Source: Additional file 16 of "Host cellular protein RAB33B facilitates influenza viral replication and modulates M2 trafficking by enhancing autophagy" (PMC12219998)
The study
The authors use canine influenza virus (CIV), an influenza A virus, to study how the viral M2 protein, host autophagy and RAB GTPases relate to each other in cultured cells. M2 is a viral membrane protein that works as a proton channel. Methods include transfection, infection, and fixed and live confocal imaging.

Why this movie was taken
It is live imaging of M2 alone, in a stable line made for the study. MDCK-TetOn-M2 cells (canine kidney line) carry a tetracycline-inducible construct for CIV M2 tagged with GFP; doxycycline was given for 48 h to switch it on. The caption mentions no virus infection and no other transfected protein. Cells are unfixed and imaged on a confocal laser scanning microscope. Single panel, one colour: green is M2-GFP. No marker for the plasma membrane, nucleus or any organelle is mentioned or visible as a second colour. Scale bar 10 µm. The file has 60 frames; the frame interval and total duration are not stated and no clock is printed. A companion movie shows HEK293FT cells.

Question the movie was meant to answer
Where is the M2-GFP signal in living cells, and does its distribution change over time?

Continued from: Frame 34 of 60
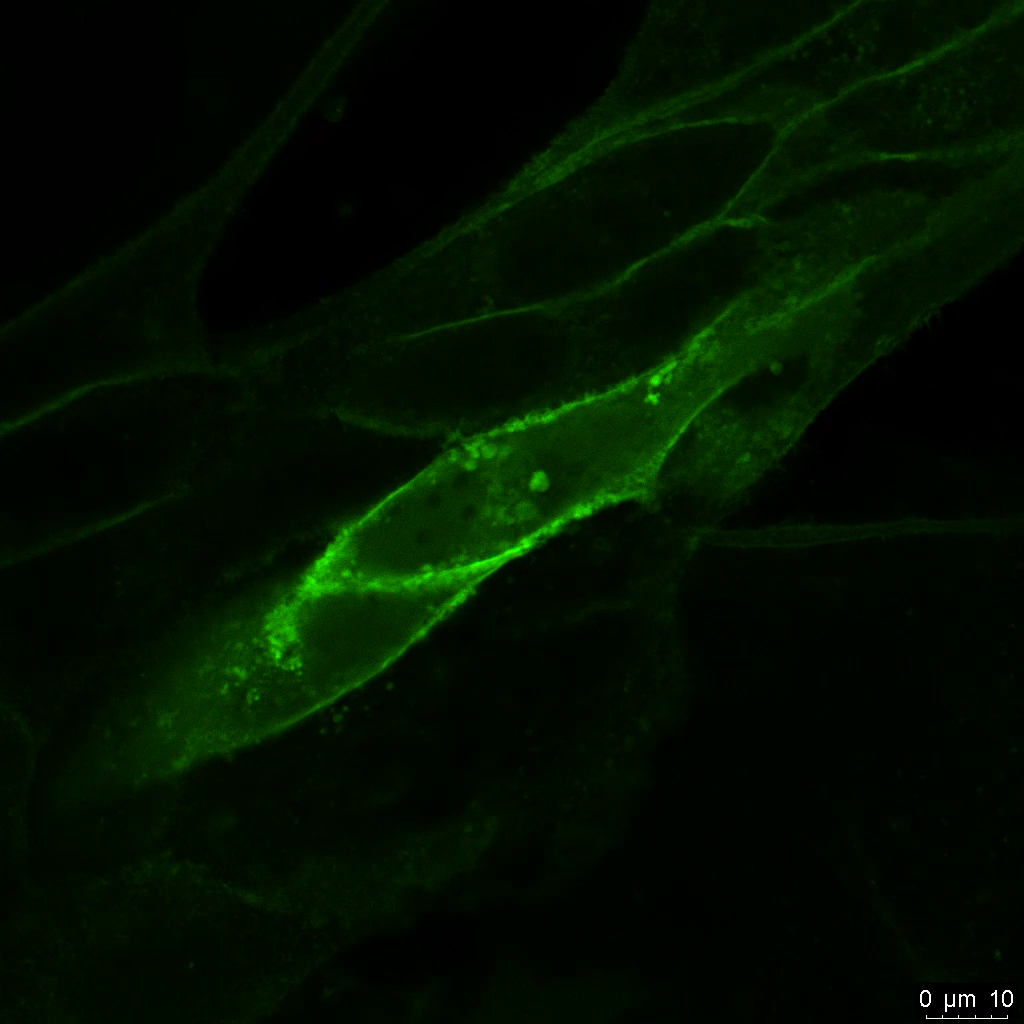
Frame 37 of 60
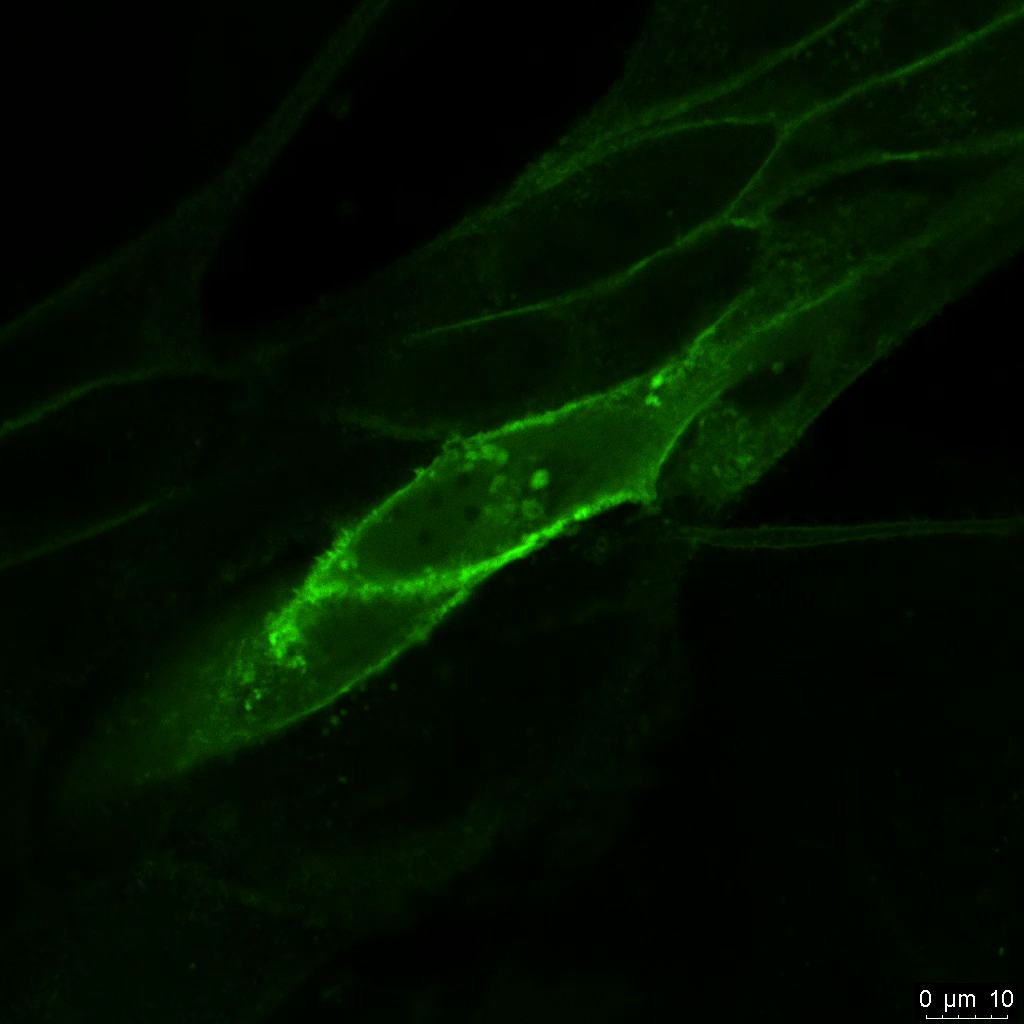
M2 keeps its surface and internal pools, and the clearest gain is evidence for how it sits in the internal ones. Below the upper cell's largest body, the dimmer compartment resolves again from a hazy disc into a ring about 2 µm across with a darker centre, and holds that form over successive frames. This strengthens the case for M2 in the limiting membrane of a vacuole-like compartment. In other work M2's channel activity neutralises acidic compartments (PMC8567314), so leakage might help enlarge such vesicles, but I do not see this one swell. The largest body remains separate and bright, and the vesicles at the upper margin shuffle slightly without visible fusion.

Spiky surface projections, probably microvilli or short filopodia, stand out more along the cell's blunt end. The concave edge sharpens again as thin, faint cell regions dim, so the earlier filling-in was probably focus rather than spreading. Outside the bright pair, two or three adjoining small rings now show, so M2 there also outlines vesicle-like membranes, in a dim neighbour or in shed material.

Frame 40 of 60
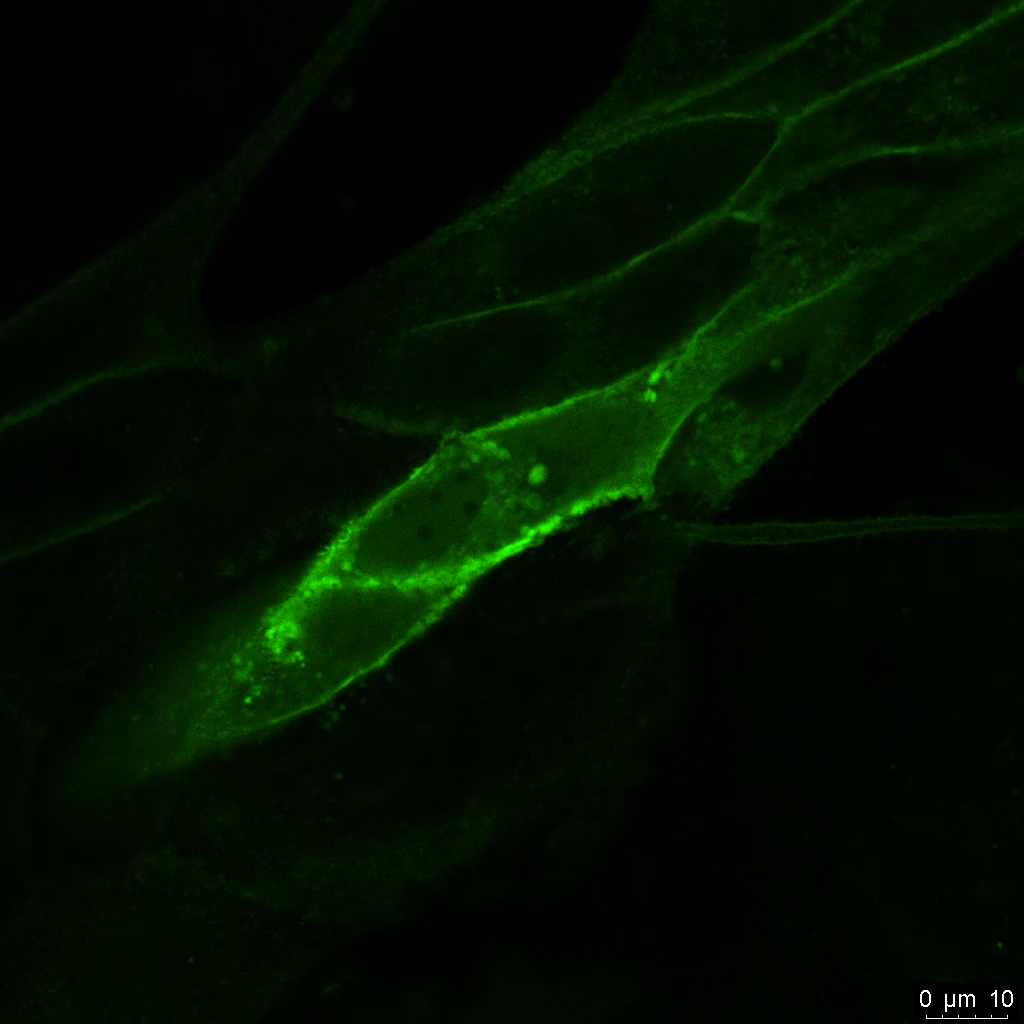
M2 stays divided between the cell surface and internal vesicles, and the only clear change is that the ring-shaped compartment below the upper cell's largest body does not last. It goes from a ring to a hazy disc and then to a dim patch, staying in place apart from field drift. The vacuole probably moved or tilted out of the optical section, since the dim vesicles beside it blur too. Breakdown of the vacuole, or loss of M2 from its membrane, is possible but less likely. Its M2 did not obviously pass to the largest body, which stays separate, with no clear gain in size or brightness. The small cluster of faint rings outside the bright pair persists, so any focus change is slight or local.

The vesicles under the upper margin now look like a continuous band rather than separate round bodies. That could be tighter clustering or overlap, and I see none opening at the plasma membrane. The arm's group remains in place, which suggests a lasting tether rather than a brief pause.

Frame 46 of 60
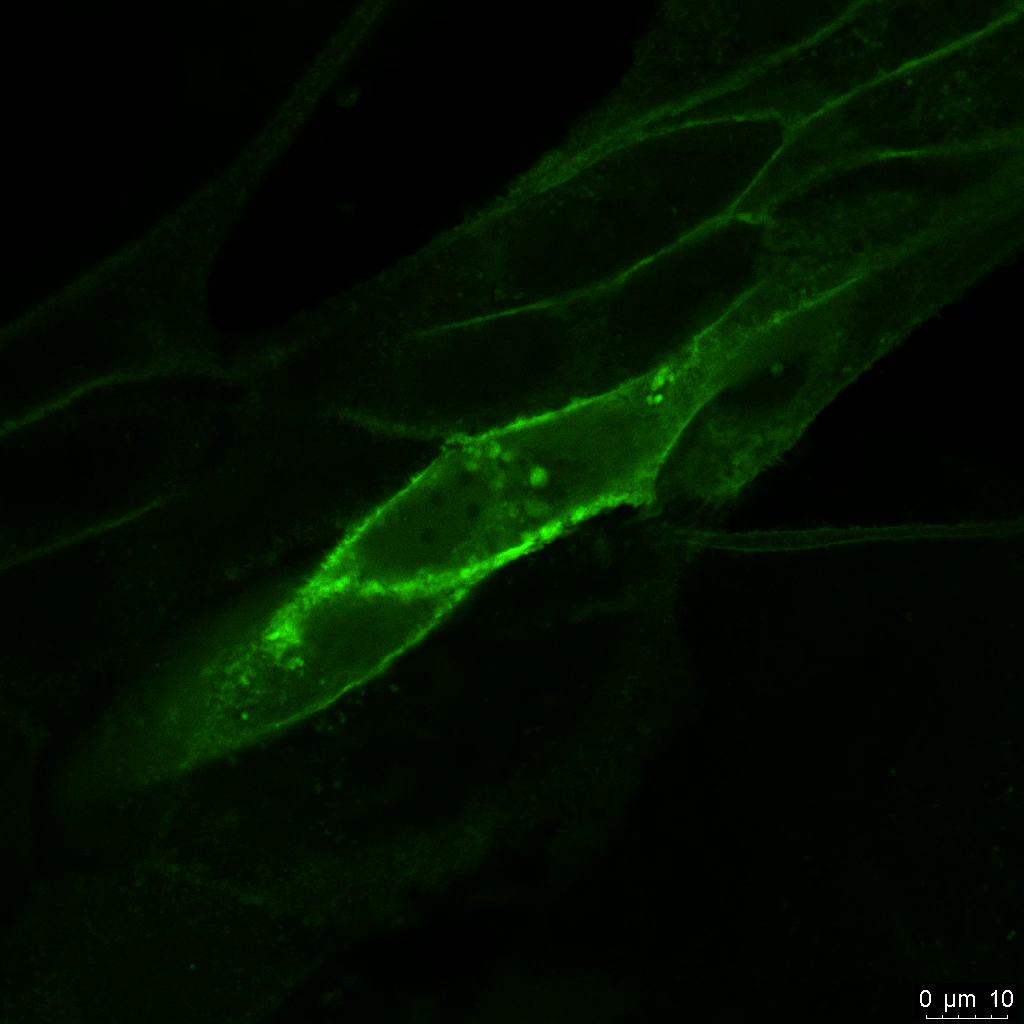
M2 still occupies the cell surface and internal vesicles with no net transfer. In the upper cell, the band beneath the margin resolves again into separate round M2-positive bodies, a couple slightly farther inside the cell. Overlap or close packing therefore explains it better than fusion of the whole group, although I cannot match every body to an earlier one and a merger of two would go unnoticed. I see none opening at the plasma membrane.

Below the largest body, the faded compartment returns in about the same place as a dim, rounded disc. This supports its having left the optical section rather than broken down, assuming it is the same vacuole. The largest body stays put, varying only slightly in outline.

The arm's group remains together, though its puncta separate more clearly, so a tether would still have to allow small local movement. In the lower cell, several M2-positive puncta at the edge of the perinuclear cluster curve around a dark, rounded space. This could be a vacuole whose own membrane carries little M2, or simply a gap between vesicles; a bent tubule is also possible.

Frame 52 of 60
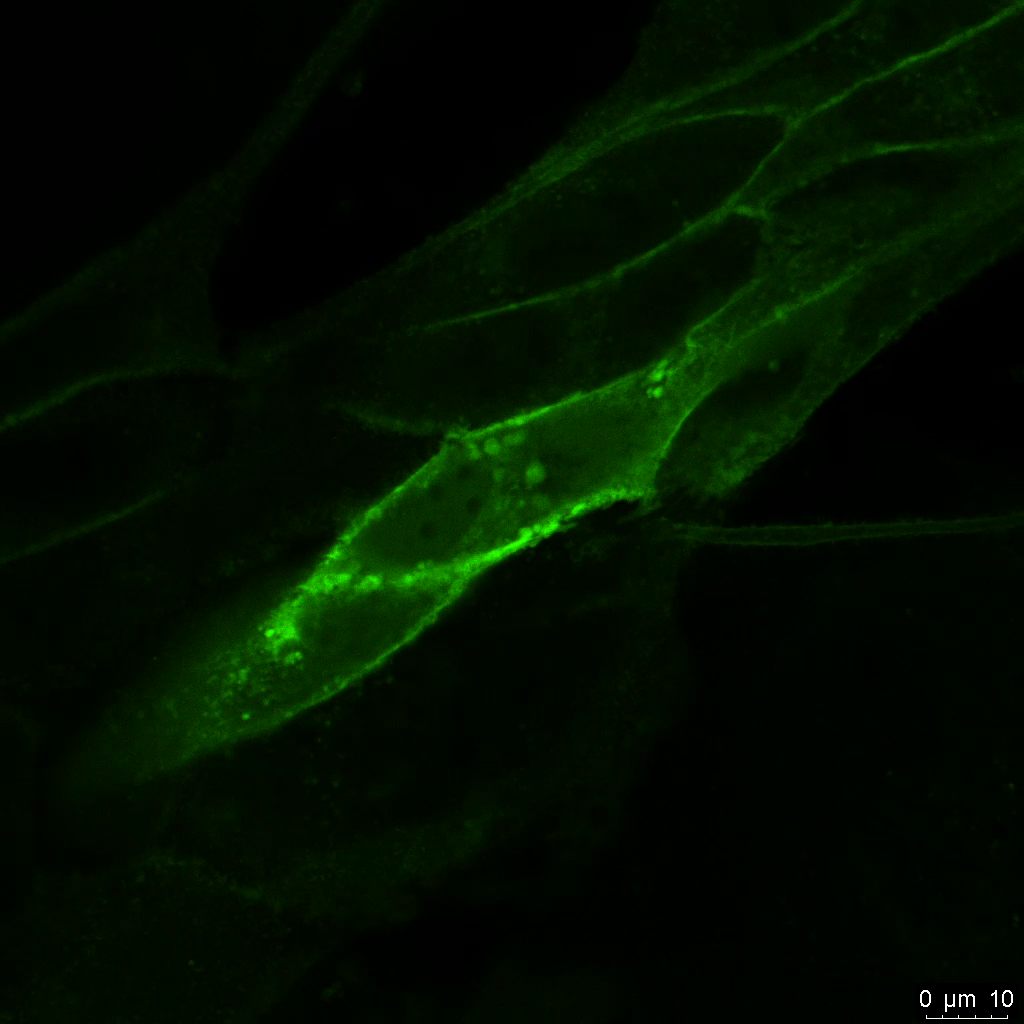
M2 keeps the same surface and internal pools, but the largest body in the upper cell changes. Over frames 46–49 its peak signal falls by about a quarter while it turns irregular and shifts about 0.6 µm, then it partly rounds up again without regaining its brightness. Fading of the whole field cannot explain this, because the arm's group loses much less. The body may have moved partly out of the optical section, changed shape, or lost M2 in a small carrier; no released carrier is visible. The compartment below it stays visible, then dims again in place.

At the contact between the two cells, the M2 band was already beaded; now a gap opens along part of it and the spots on either side stand apart. These could be folds of the paired membranes, or vesicles just beneath them. A burst of endocytosis is less likely, because no spot moves inward.

The vesicles under the upper cell's margin remain separate round bodies, shuffling slightly without opening at the surface. The arm's group is still in place. In the lower cell, the curved row of puncta persists around its dark space, so it is probably a stable arrangement, not a momentary overlap.

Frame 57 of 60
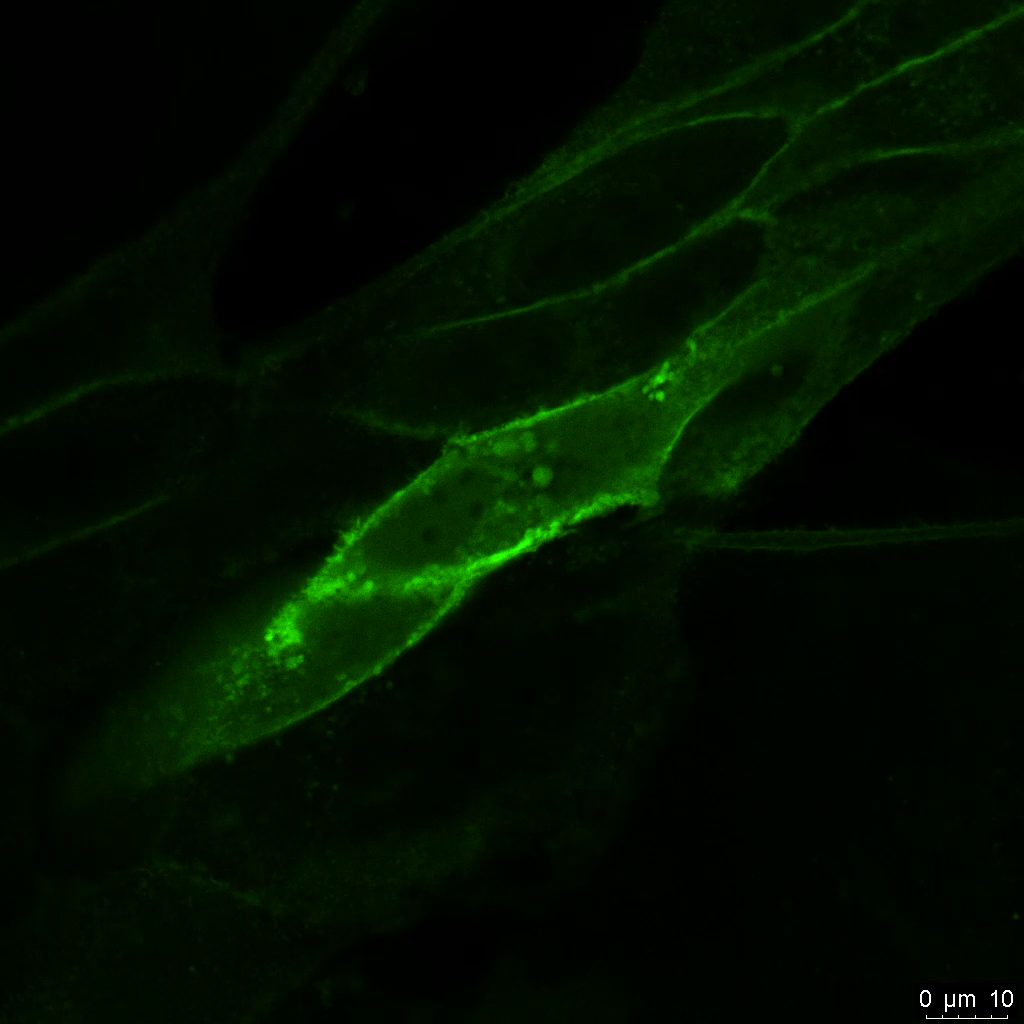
M2 remains at the surface and in internal vesicles, with no net transfer between them. The largest body in the upper cell rounds into a smooth sphere and shifts only about half a micrometre relative to the nucleus, toward the arm; local jostling explains this better than sustained motor transport. It brightens briefly around frame 54 and then dims again without vanishing, as expected of a sphere moving through the optical section. The vesicles under the upper margin blend into an elongated patch again. Because a similar band separated earlier, close packing or overlap remains more likely than fusion.

A faint thread appears between this group and the largest body, perhaps a membrane tubule or the edge of the nuclear region; I cannot show that it carries M2 between them.

At the contact between the cells, the gap in the band widens and that stretch dims, while fine surface projections stand out at the upper cell's blunt end. A focus change fits both better than M2 removal. In the lower cell, the puncta that curve around a dark space are still there, slightly blurred against the perinuclear cluster. The arm's group stays in place.

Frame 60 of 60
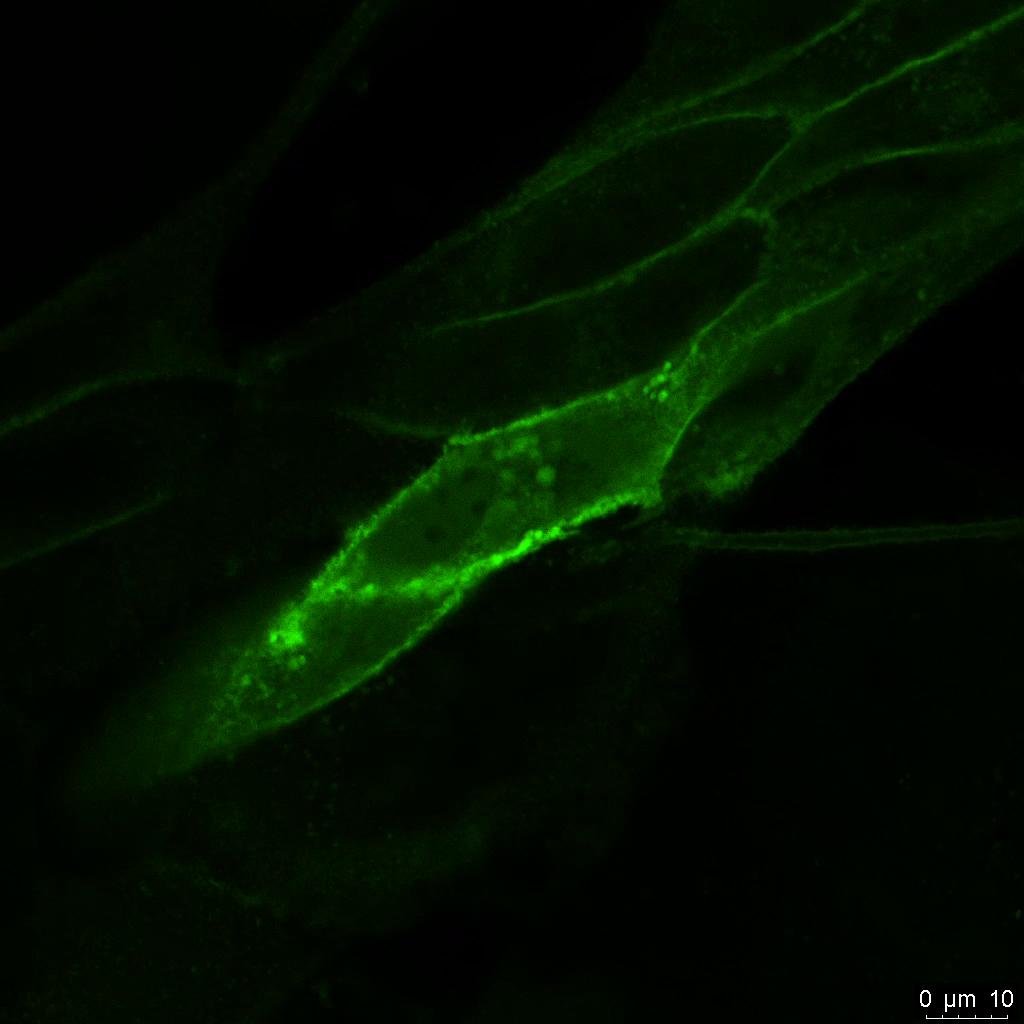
M2 ends the movie as it began, at the cell surface and in internal vesicles; only the vesicle arrangement changes. In the upper cell, the elongated patch under the margin separates once more into round M2-positive bodies, so repeated packing and parting fits these vesicles better than fusion. The thread I saw running toward the largest body is gone, and rounded compartments occupy the space between it and the nucleus. This weakens the tubule reading, and a row of vesicles partly in focus is likelier. The largest body keeps its place relative to the nucleoli, although it is now much dimmer than at the start, and the arm's group stays in place.

Over the whole series, M2 made without other viral proteins holds a stable distribution. Most of its vesicles jostle locally, but one body ran out along the arm, paused and apparently came back to the nucleus, so both directions of transport are available. Stability could therefore reflect balanced delivery and retrieval, or slow exchange between pools; total signal cannot separate these. I saw no clear fusion with the plasma membrane or internalisation, and without markers the vesicles could be endosomal, lysosomal, Golgi-derived or autophagic.

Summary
M2 is a viral membrane protein, and host membrane traffic determines which compartments hold it. From other work, it passes through the ER and Golgi to the plasma membrane (PMC5165196). After 48 h of doxycycline, two adjoining MDCK cells express M2-GFP strongly, with signal at the surface, their contact and internal vesicles (frame 1). One round body travels about 4 µm outward along the upper cell's arm (frames 1–4), pauses, fades and reappears (frames 5–14), then apparently runs about 9 µm back to the perinuclear vesicles (frames 14–21), most of it in two frame intervals. A different group near the arm's margin stays in place throughout. Vesicles near the nucleus repeatedly crowd and separate without clear fusion, and one shows a rim (frames 26–32 and 36–38), fitting M2 in a limiting membrane. The largest body dims, sharply around frames 46–49. The surface becomes more beaded and the arm's outline changes, but focus shifts could contribute to both. Both M2 pools persist to frame 60, so delivery and retrieval are either balanced or slow. Without a frame interval, no rates can be given.

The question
The movie answers partly. In living cells, M2-GFP lies mainly along the cell surface and contact, with a second pool in puncta, rings and larger round vesicles, many beside the nucleus (frames 1, 14, 34, 46 and 60). The companion HEK293FT cells show the same two pools, with many perinuclear rings. The overall distribution does not clearly change. Vesicles mostly rearrange locally, apart from one body's transport out and back (frames 1–21). I saw no definite vesicle fusion with the surface, internalisation or net transfer between pools; a bright compartment at the cell contact flattens around frames 22–30, but fusion there is unproven. The movie cannot identify the vesicles, give speeds or separate steady exchange from slow turnover, because it has no organelle marker or frame interval and focus varies. Only two cells are bright enough to follow in detail.

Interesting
1. In the same arm, one body moves out and back while a group near the margin stays put to frame 60. Motors and tracks seem available, so the stationary group may be tethered or lack active motors. I am sure it stays, fairly sure the returning body is the same one, unsure of the cause. Image microtubules and RAB markers with M2 at a known interval, then depolymerise microtubules.

2. Some vesicles look like rings while the largest looks filled, and it loses about a third of its peak signal by frame 60 while the arm's stationary group ends brighter than it began. M2 may enter internal membranes, its channel activity may alter compartments, or bodies may simply change depth. I am sure of the ring and the dimming, unsure why. Take z-stacks with LC3, LAMP1 and a pH probe, and compare a channel-dead mutant and GFP alone. In other work M2 recruits LC3 to wrongly neutral compartments (PMC8567314).

3. Faint neighbours also hold weak puncta, and a cluster of small rings lies outside the bright pair (frames 28–60), so internal M2 may not need high expression. Confidence is moderate, since the rings could be shed membrane. Titrate doxycycline and measure the internal fraction in each cell; photobleach the surface to measure exchange.

